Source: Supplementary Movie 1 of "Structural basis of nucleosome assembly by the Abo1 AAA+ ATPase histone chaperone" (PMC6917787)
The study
The authors purify Abo1, a fission yeast (S. pombe) AAA+ ATPase of the ATAD2 family that binds histones H3–H4, and study its structure and what it does with histones and DNA in vitro.

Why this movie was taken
It is a single-tethered DNA curtain assay with purified parts, no cells. Lambda-phage DNA molecules are anchored by one end to a lipid bilayer and lined up at nanofabricated chromium barriers. Buffer flow stretches them along the surface, where TIRF microscopy can see them; without flow they recoil out of the illuminated layer. Red is Cy5 on H3–H4 (Xenopus histones, dye on H4); the DNA is not shown in a separate colour. Here 5 nM Abo1 and 12.5 nM Cy5–H3–H4 were pre-mixed with 1 mM ATP, injected, held 15 min without flow, then examined by resuming flow, at 23 °C. A companion movie omits Abo1. Single panel; frame interval, scale and the times of any flow switching in the movie are not given.

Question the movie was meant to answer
With Abo1 and ATP present, is Cy5–H3–H4 signal associated with the DNA, and how does it respond to flow?

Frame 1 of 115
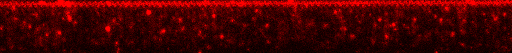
The system is a minimal version of histone deposition: lambda DNA, Cy5-labelled H3–H4, Abo1 and ATP, with no other chaperones or remodellers. H3–H4 is strongly basic, so free histones readily stick to DNA and other surfaces in disordered ways; in cells, chaperones shield them and guide them onto DNA, where H3–H4 can wrap it as a tetrasome. Abo1 is an AAA+ ATPase, a family that typically forms hexameric rings and uses ATP hydrolysis to remodel bound partners. The experiment asks whether, with Abo1 and ATP, H3–H4 becomes attached to DNA. Flow is the test: histones on a single-tethered DNA should extend and recoil with it, whereas histones stuck to the bilayer or glass should stay put.

At this moment H3–H4 is concentrated along the toothed chromium barrier, where the DNA tethers gather, and spread beyond it as puncta over a diffuse haze that fades with distance. A few puncta line up along the expected stretching direction. DNA stretched by flow with histones along it would look like this. Histone adsorbed to the chromium or the bilayer could supply part of the signal, and one frame cannot separate the two.

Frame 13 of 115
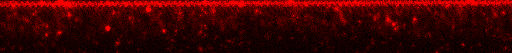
The DNA appears to begin recoiling at the end of this interval, carrying H3–H4 with it. Until about frame 11 many histone puncta hold their distance from the barrier while jittering, as expected for cargo on a thermally fluctuating, flow-stretched DNA. By frame 13 many have faded or vanished together, especially far from the barrier. A few signals shift or smear toward the tethered ends, and one punctum in the right half had already moved barrier-ward by frame 11. A drop in flow would explain this: slack DNA coils back and leaves the thin TIRF layer. Bleaching or dissociation should not produce such a synchronous loss.

Several bright puncta stay fixed, so those histones are probably stuck to the surface, an internal control for the mobile ones. The DNA was therefore probably extended from the start, with much of the H3–H4 riding on it. Reappearance of the lost puncta at the same positions would confirm attachment.

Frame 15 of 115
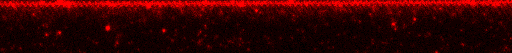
The DNA completes most of its recoil here, drawing its H3–H4 back to the tethers. Without drag from flow, thermal motion collapses a stretched DNA into a random coil, much shorter than its extended length and mostly above the TIRF layer. The histone haze retreats in step: at frame 14 it still reaches about half as far from the barrier as before, and by frame 15 about a third. A slanted histone streak in the right half shortens to a spot at the barrier and then merges with it, and a bright punctum near the barrier at left also slides in. The remaining haze is probably histone on coils moving too fast to resolve.

Several puncta farther out do not move, including one whose mobile neighbour vanishes, which strengthens the case that they are surface-stuck. This directed retreat fits DNA-bound H3–H4 better than bleaching or release, but does not show whether the histones form tetrasomes or how much Abo1 contributed.

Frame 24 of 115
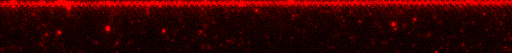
The DNA sits relaxed for most of this interval, then seems to start stretching again at the very end, bringing H3–H4 back out from the barrier. The recoil has a slow tail: the histone haze keeps closing on the barrier until about frame 19. From then to frame 23 only a thin fringe remains, as expected if histone-bearing coils stay near their tethers and mostly above the TIRF layer.

At frame 24, faint histone haze spreads outward along much of the barrier, and short streaks emerge from two bright barrier spots in the left half. Resumed flow pulling out DNA would probably do this. Histones released into solution should be washed away rather than return as streaks rooted at the barrier.

The bright isolated puncta hold their positions throughout, supporting surface adsorption. One frame of return is only a beginning; recovery of the earlier mobile puncta at their old distances would be the stronger evidence that H3–H4 stayed bound.

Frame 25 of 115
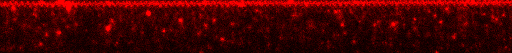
The DNA re-extends abruptly, bringing its H3–H4 back into the TIRF layer. Between frames 24 and 25, histone puncta and haze reappear together across the whole curtain, at many distances from the barrier. This supports my reading that flow had just resumed at frame 24: drag pulls each coil out and holds it near the surface. Extension takes about two frames, whereas the recoil spread over several, as expected when flow drives one and thermal relaxation the other.

One returning H3–H4 punctum trails a faint streak away from the barrier, probably fainter histone farther along the same DNA, or motion blur as it stretches. The surface-stuck puncta keep their places among the returning ones.

The two streaks of frame 24 now part ways. One has become a compact punctum standing off the barrier where a mobile punctum stood before the recoil, so that histone probably stayed on its DNA. The other, near the left end, is still a wedge rooted at the barrier, although a bright cluster stood clear of the barrier there before. Its DNA may not be fully pulled out. Newly delivered histones could add signal, but such a simultaneous return fits cargo that stayed bound.

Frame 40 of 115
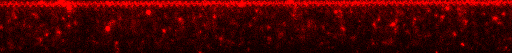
The DNA remains extended and H3–H4 stays on it, but the extension is not quite constant. Mobile histones creep toward the tethers by about 5% of their distance, in all parts of the curtain, while surface-stuck puncta do not move. A shared, proportional shift means the DNA itself is slowly shortening. Flow easing after its restart is a likely cause; gradual compaction by bound histone is possible. Many H3–H4 puncta also flicker and shift between frames, as expected from thermal motion within and out of the TIRF layer.

Near the left end, the H3–H4 wedge stays against the barrier throughout. That histone is not simply late in stretching; its DNA is probably snagged, tangled or stuck close to the tether.

In the right half, H3–H4 traces a slanted line out from near the barrier, apparently several histones or clusters along one DNA. Its far part seems to point one way at frame 27 and faintly the other at frame 33, as a swinging free end beyond a briefly pinned bend might, though a neighbouring molecule could mimic this. By frame 40 the line is dimmer, but its neighbours persist, so local motion or bleaching is as likely as histone loss.

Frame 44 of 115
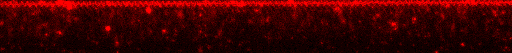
The DNA appears to begin a second recoil, pulling its H3–H4 back toward the tethers. Through frame 42 the histone puncta keep their distances with the usual jitter. A few outlying ones blur or dim at frame 43, and by frame 44 many have faded together, most clearly far from the barrier. One H3–H4 punctum in the left half stays compact through frame 43, then becomes a diffuse patch closer to the barrier, as expected if its slackening DNA is moving during the exposure. Flow has probably dropped again.

The slanted histone line in the right half is clear again at frames 41 and 43, so its dimming at frame 40 was not lasting histone loss. At frame 44 its outer end draws in. The brightest isolated puncta stay put, which argues against a general focus loss and again marks them as surface-stuck. A second coordinated retreat suggests that much of the H3–H4 stayed DNA-bound through the first cycle.

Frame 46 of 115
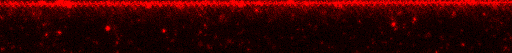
The DNA completes most of its second recoil, reeling its H3–H4 back to the tethers. Stretched DNA behaves as an entropic spring: once drag falls, thermal motion favours the many coiled shapes over the few extended ones. The histone haze still reaches well out from the barrier at frame 44, shrinks to about half its extended reach at frame 45 and to about a third by frame 46. The slanted histone line in the right half collapses to a spot at the barrier and then nearly merges with it. A bright punctum near the barrier at left slides in too, and the diffuse patch noted earlier moves closer before disappearing.

The slanted line and the left punctum apparently repeat their first-recoil behaviour, so these histones probably stayed on the same DNA through a full cycle. The line's full retraction also means that any pinning at its bend was not permanent. The bright outlying puncta do not follow, as expected for surface-stuck histone. Stable attachment is supported, but tetrasome formation and Abo1's contribution remain untested here.

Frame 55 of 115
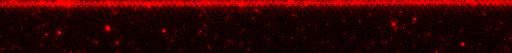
The DNA finishes recoiling and then stays relaxed, holding its H3–H4 near the tethers or above the TIRF layer. The histone haze beside the barrier is still visible at frames 46 and 47, has nearly gone by frame 49 and then remains a thin fringe through frame 55. This slow tail is expected: as a chain approaches its coiled shape, its entropic pull weakens, so the last retraction is slowest. No streaks or returning puncta mark a new extension, so flow is probably still off.

The puncta that remain hold their positions, as expected for surface-adsorbed histone. Some faint ones form a loose column left of centre, and a faint slanted track links the barrier to the bright pair at right. Both could be histone on DNA stuck along its length, although chance alignment is possible. Static histone is therefore not necessarily DNA-free. The next extension will test whether the mobile H3–H4 survived this second slack period.

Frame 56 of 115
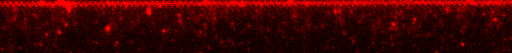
The DNA stretches out a second time, and its H3–H4 comes back with it. Flow has probably resumed: within a single frame, histone haze and puncta reappear together along the curtain, from the barrier to well beyond it. A bright punctum returns close to the barrier in the left half, probably the one that slid in during both recoils. Farther left, H3–H4 again bulges from the barrier as a short wedge, just where a wedge stayed throughout the previous extension. That DNA is probably still caught near its tether, although a new punctum lies beyond it. The slanted line in the right half also reappears faintly, so those histones probably survived another slack period on the same DNA.

The bright outlying puncta have not moved, as expected for surface-stuck histone. Fresh histone arriving with flow could add to the haze, but would not readily restore these landmarks. Repeated return supports stable DNA binding; it does not show whether H3–H4 wraps the DNA as tetrasomes, nor what Abo1 contributed.

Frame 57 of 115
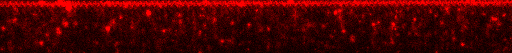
The DNA finishes its second extension here, and its H3–H4 settles into distinct positions along the curtain. The histone haze of frame 56 sharpens into many separate puncta, including ones far from the barrier. That probably means the chains were still unwinding at frame 56 and are now pulled taut and held within the TIRF layer. As in the first cycle, stretching takes about two frames, faster than the recoil.

The slanted histone line in the right half is clear again, running from near the barrier to a punctum at its outer end, so several histones or clusters seem to have kept their order on that DNA. The punctum near the barrier at left remains in place.

Two static puncta in the left half now look elongated or doubled. DNA-bound histone probably came to lie beside surface-stuck histone, although those puncta could themselves sit on partly pinned DNA. Their brightening need not mean new binding.

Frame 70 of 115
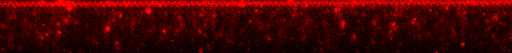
The DNA stays extended for most of this interval but slowly shortens, then appears to start a third recoil at the end. Between about frames 58 and 68 mobile H3–H4 draws barrier-ward by about 7% of its distance across the curtain, while surface-stuck puncta stay put. The earlier slow creep had been undone by the latest re-extension, so permanent compaction is unlikely to explain it; easing flow is a simpler guess. By frame 70 many puncta have dimmed together and haze remains, as expected if flow has dropped and slackening DNA is leaving the TIRF layer.

Neighbouring puncta in the left half separate the two populations. One doubled punctum resolves by frame 63 into a fixed spot and a mobile one creeping toward the barrier; at frame 70 the mobile one nearly vanishes while the fixed one stays bright. Another punctum farther out wobbles, then smears and shifts toward the barrier. DNA-bound histone had therefore come to lie beside surface-stuck histone.

The slanted histone line at right persists through frame 68, and its outer end blurs and draws in by frame 70. Bleaching may dim individual puncta, but would not readily cause such a coordinated change.

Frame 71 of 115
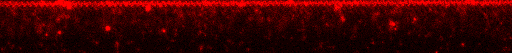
The DNA is now clearly in its third recoil, drawing H3–H4 toward the tethers and confirming that the dimming at frame 70 was the start of slackening. The histone haze thins most at the far side of the curtain and persists nearer the barrier, as expected when the free ends retract the farthest.

Near the left end, a diffuse histone patch moves barrier-ward while a short streak farther out disappears. Two compact puncta beside them do not move, so bleaching or focus loss cannot easily explain the shift. The slanted line in the right half shortens again, its outer punctum drawing in and its inner end brightening at the barrier, and the punctum near the barrier at left edges inward.

These landmarks are retracting for a third time, so their H3–H4 has probably stayed on the same DNA through two full cycles. Recoil is not finished: haze and the outer punctum of the slanted line still stand off the barrier.

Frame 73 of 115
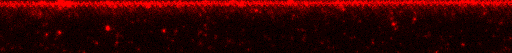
The DNA completes most of its third recoil, bringing its H3–H4 close to the tethers. Near the left end, the diffuse histone patch moves toward the barrier at each frame, while the two compact puncta just beyond it stay put. The outer punctum of the slanted line likewise draws in stepwise, nearly reaching the barrier by frame 73, and the punctum near the barrier at left merges with it. Their steps seem to shorten, as expected when the chain's entropic pull weakens near its coiled shape. The wider histone haze narrows to a fringe, but the left patch still stands slightly off the barrier, so relaxation is not quite finished.

The blurred bright cluster at right resolves into a short slanted row of fixed puncta. Mobile histone on a neighbouring DNA has probably left it, exposing surface-stuck histone or histone on a pinned DNA segment. Progressive retraction, rather than fading in place, again favours DNA-bound cargo over release or bleaching.

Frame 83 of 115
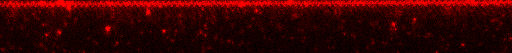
The DNA finishes its third recoil, rests slack, then begins a third extension that pulls its H3–H4 back out. By about frame 76 the histone fringe has narrowed close to the barrier, and little changes through frame 82, as expected for coiled DNA near its tethers or above the TIRF layer. At frame 83, flow has probably resumed: haze spreads outward along the curtain, and the landmark punctum near the barrier at left re-emerges as a slightly elongated spot, probably blurred by motion. Farther left, H3–H4 again bulges from the barrier, much as in the first two extensions. These histones have probably stayed on the same DNA through three slack periods.

Extension looks incomplete, since the haze fades with distance and the slanted line in the right half is not yet clear. The bright isolated puncta and the short row at right keep their places throughout, so flow has not dislodged that surface-stuck or pinned histone.

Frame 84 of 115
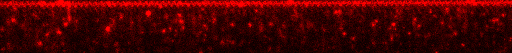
The DNA reaches near-full extension for the third time, carrying its H3–H4 back into the TIRF layer. Histone puncta brighten or reappear together from the barrier to the far side of the curtain, which supports resumed flow and suggests that frame 83 caught the chains only partly pulled out.

Near the left end, the H3–H4 bulge that stayed a short wedge at the barrier through two earlier extensions is now drawn out into a thin streak, ending beside a punctum close to a fixed spot. Its DNA was probably snagged or tangled near the tether and is coming free; the streak may be one cluster blurred as it travels during the exposure, or several along the DNA. The punctum near the barrier, also at left, sharpens from its elongated shape and sits slightly farther out, so its DNA has probably become taut. Left of centre, a short row of puncta brightens where only faint smudges lay before; mobile histone may be joining signal already there, on a stuck DNA segment or the surface.

Puncta return around the slanted line at right, but a continuous line is not clear. The overall return again favours retained H3–H4 over fresh binding, without revealing tetrasome structure or Abo1's role.

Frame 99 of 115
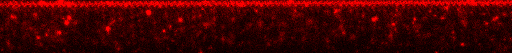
The DNA stays extended and keeps most of its H3–H4 spread along the curtain, but it slowly shortens again: mobile histones draw barrier-ward by about 6% of their distance by the end, while surface-stuck puncta do not move. This third repeat fits flow easing after each restart, though slow reversible compaction is not excluded.

The streak near the left end is gone by frame 85. The wedge at the barrier goes with it, and a bright doubled punctum now stands clear of the barrier, where nothing fixed shows during slack. The histone cluster held near the tether through two extensions has therefore probably been freed with its DNA, and the streak was its motion.

At right, the slanted histone line is continuous again at frame 87 and keeps its order, a third recovery of this landmark. In the bright pair just beyond it, one punctum intensifies by frame 87 and the two then merge and wobble. Both disappear in slack, so these are probably mobile clusters on one DNA or neighbouring DNAs coming together.

Several mid-curtain puncta dim around frame 89 and stay faint. Bleaching, histone loss or DNA lifting out of the TIRF layer could each explain that. Frame 99's slight blur is not another recoil so far, because no landmark has drawn in sharply.

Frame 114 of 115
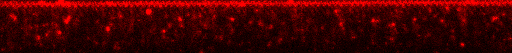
The DNA stays extended to near the end of the movie, and most of its H3–H4 stays with it. The histone haze does not retreat toward the tethers, so the slight blur at frame 99 was thermal motion or brief defocus rather than a fourth recoil.

The slanted line at right keeps its order. Its outer cluster splits into two puncta at frame 101, partly merges and separates again by frame 114, probably as neighbouring histones on one DNA jitter together. A punctum beside it comes and goes, as expected for histone on a loosely held free end. The doubled punctum in the left half likewise merges and separates, while the brightest isolated spots stay fixed.

One mid-curtain punctum appears by frame 104 and persists. If it is one of those that dimmed earlier, DNA lifting out of the TIRF layer is likelier than bleaching; newly bound histone remains possible.

Three recoil-and-return cycles support stable H3–H4 attachment to DNA. Abo1's contribution requires the companion movie, and tetrasome formation needs other evidence.

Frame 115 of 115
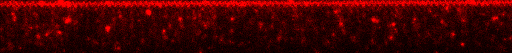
The DNA ends the movie still extended, with H3–H4 spread along the curtain, so no fourth recoil begins. Over this single frame the histones only flicker and jitter. Far from the barrier at right, a faint punctum brightens and seems to lie slightly farther out, while its neighbours closer to the barrier barely shift. A histone on a free DNA end dipping deeper into the TIRF layer would do this, and one frame cannot show new binding. A few puncta near the left end dim without moving toward the tethers, which likewise need not mean loss.

The slanted line at right and the fixed bright puncta keep their places. The movie therefore closes with mobile H3–H4 that is probably DNA-bound beside a surface-stuck population. The repeated retreat and return is the main evidence for attachment; whether Abo1 is needed rests on the companion movie, and this assay does not resolve how H3–H4 sits on the DNA.

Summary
Flow stretches tethered lambda DNA along the bilayer. When drag falls, thermal motion coils it back toward its tether and largely out of the TIRF layer. H3–H4 shares this motion. DNA and flow are not directly visible, so both are inferred from the histones.

H3–H4 is spread along probably extended DNA from frame 1 to about 11, retracts from frame 12 to about 19, stays near the barrier until 23 and returns at 24–25. A second retraction begins at frames 43–44 and ends near 49; return follows at 56–57. The third begins around frame 70, finishes near 76, and return comes at 83–84. H3–H4 then stays extended through frame 115. Each recoil takes about six or seven frames, each extension about two.

Within each extended period after a restart, mobile histones creep barrier-ward by 5–8% of their distance, and the next restart undoes it. Landmarks such as the slanted line at right return repeatedly, so much H3–H4 probably stays bound to the same molecules. A cluster near the left end is an exception: it stands off the barrier at first, is held as a wedge at the barrier through two extensions, and is freed at frames 84–85. A second population never moves and is probably surface-stuck, or on pinned DNA. Real times cannot be given without a frame interval.

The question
Yes: with Abo1 and ATP present, much Cy5–H3–H4 behaves as DNA-bound cargo. It retracts toward the tethers (frames 12–19, 43–49, 70–76) and returns across the curtain (24–25, 56–57, 83–84), while fixed puncta provide an internal control. Retraction in steps, as at frames 71–73, is hard to explain by bleaching or release.

In the companion movie without Abo1, the flow-dependent histone signal is about a tenth as strong, with the barrier of similar brightness. Identical display settings are not known, but this supports a role for Abo1; the few histones there also retract and return. A published commentary on the study reports that deposition also needs ATP [PMC7289582]; this movie cannot show that. Nor does it distinguish tetrasomes from other DNA-bound histone, or show the loading itself, which probably preceded frame 1.

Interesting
1. H3–H4 on the slanted line keeps its order through three recoils. This could mean tight binding with little sliding. Wrapping need not follow: nuclease protection of Abo1 products reportedly differs from CAF-1 tetrasomes [PMC7289582]. I am fairly sure of the order, unsure of the cause. Tracking positions against stained DNA, with salt or competitor-DNA challenges, would test it.

2. H3–H4 puncta differ widely in brightness, and some split or merge. Some may be clusters of several histones, suggesting clustered loading or aggregation, but overlapping molecules could look the same. The left-end cluster held near its tether may be histone bridging or tangling DNA. Confidence is low. Counting Cy5 bleaching steps, with labelled Abo1 in a second channel, would show how many histones each holds and whether Abo1 remains.

3. H3–H4-bearing DNA shortens slowly under flow, yet starts each extension at nearly the same length. The reset argues against permanent compaction. Flow easing after each restart is my first guess; reversible histone-driven compaction is the alternative. The creep is smaller, about 2%, in comparable periods of the movies without Abo1 and with CAF-1, but their flow may differ. I am confident of the creep, not the cause. End-labelled DNA at measured flow, with and without histone, would decide.

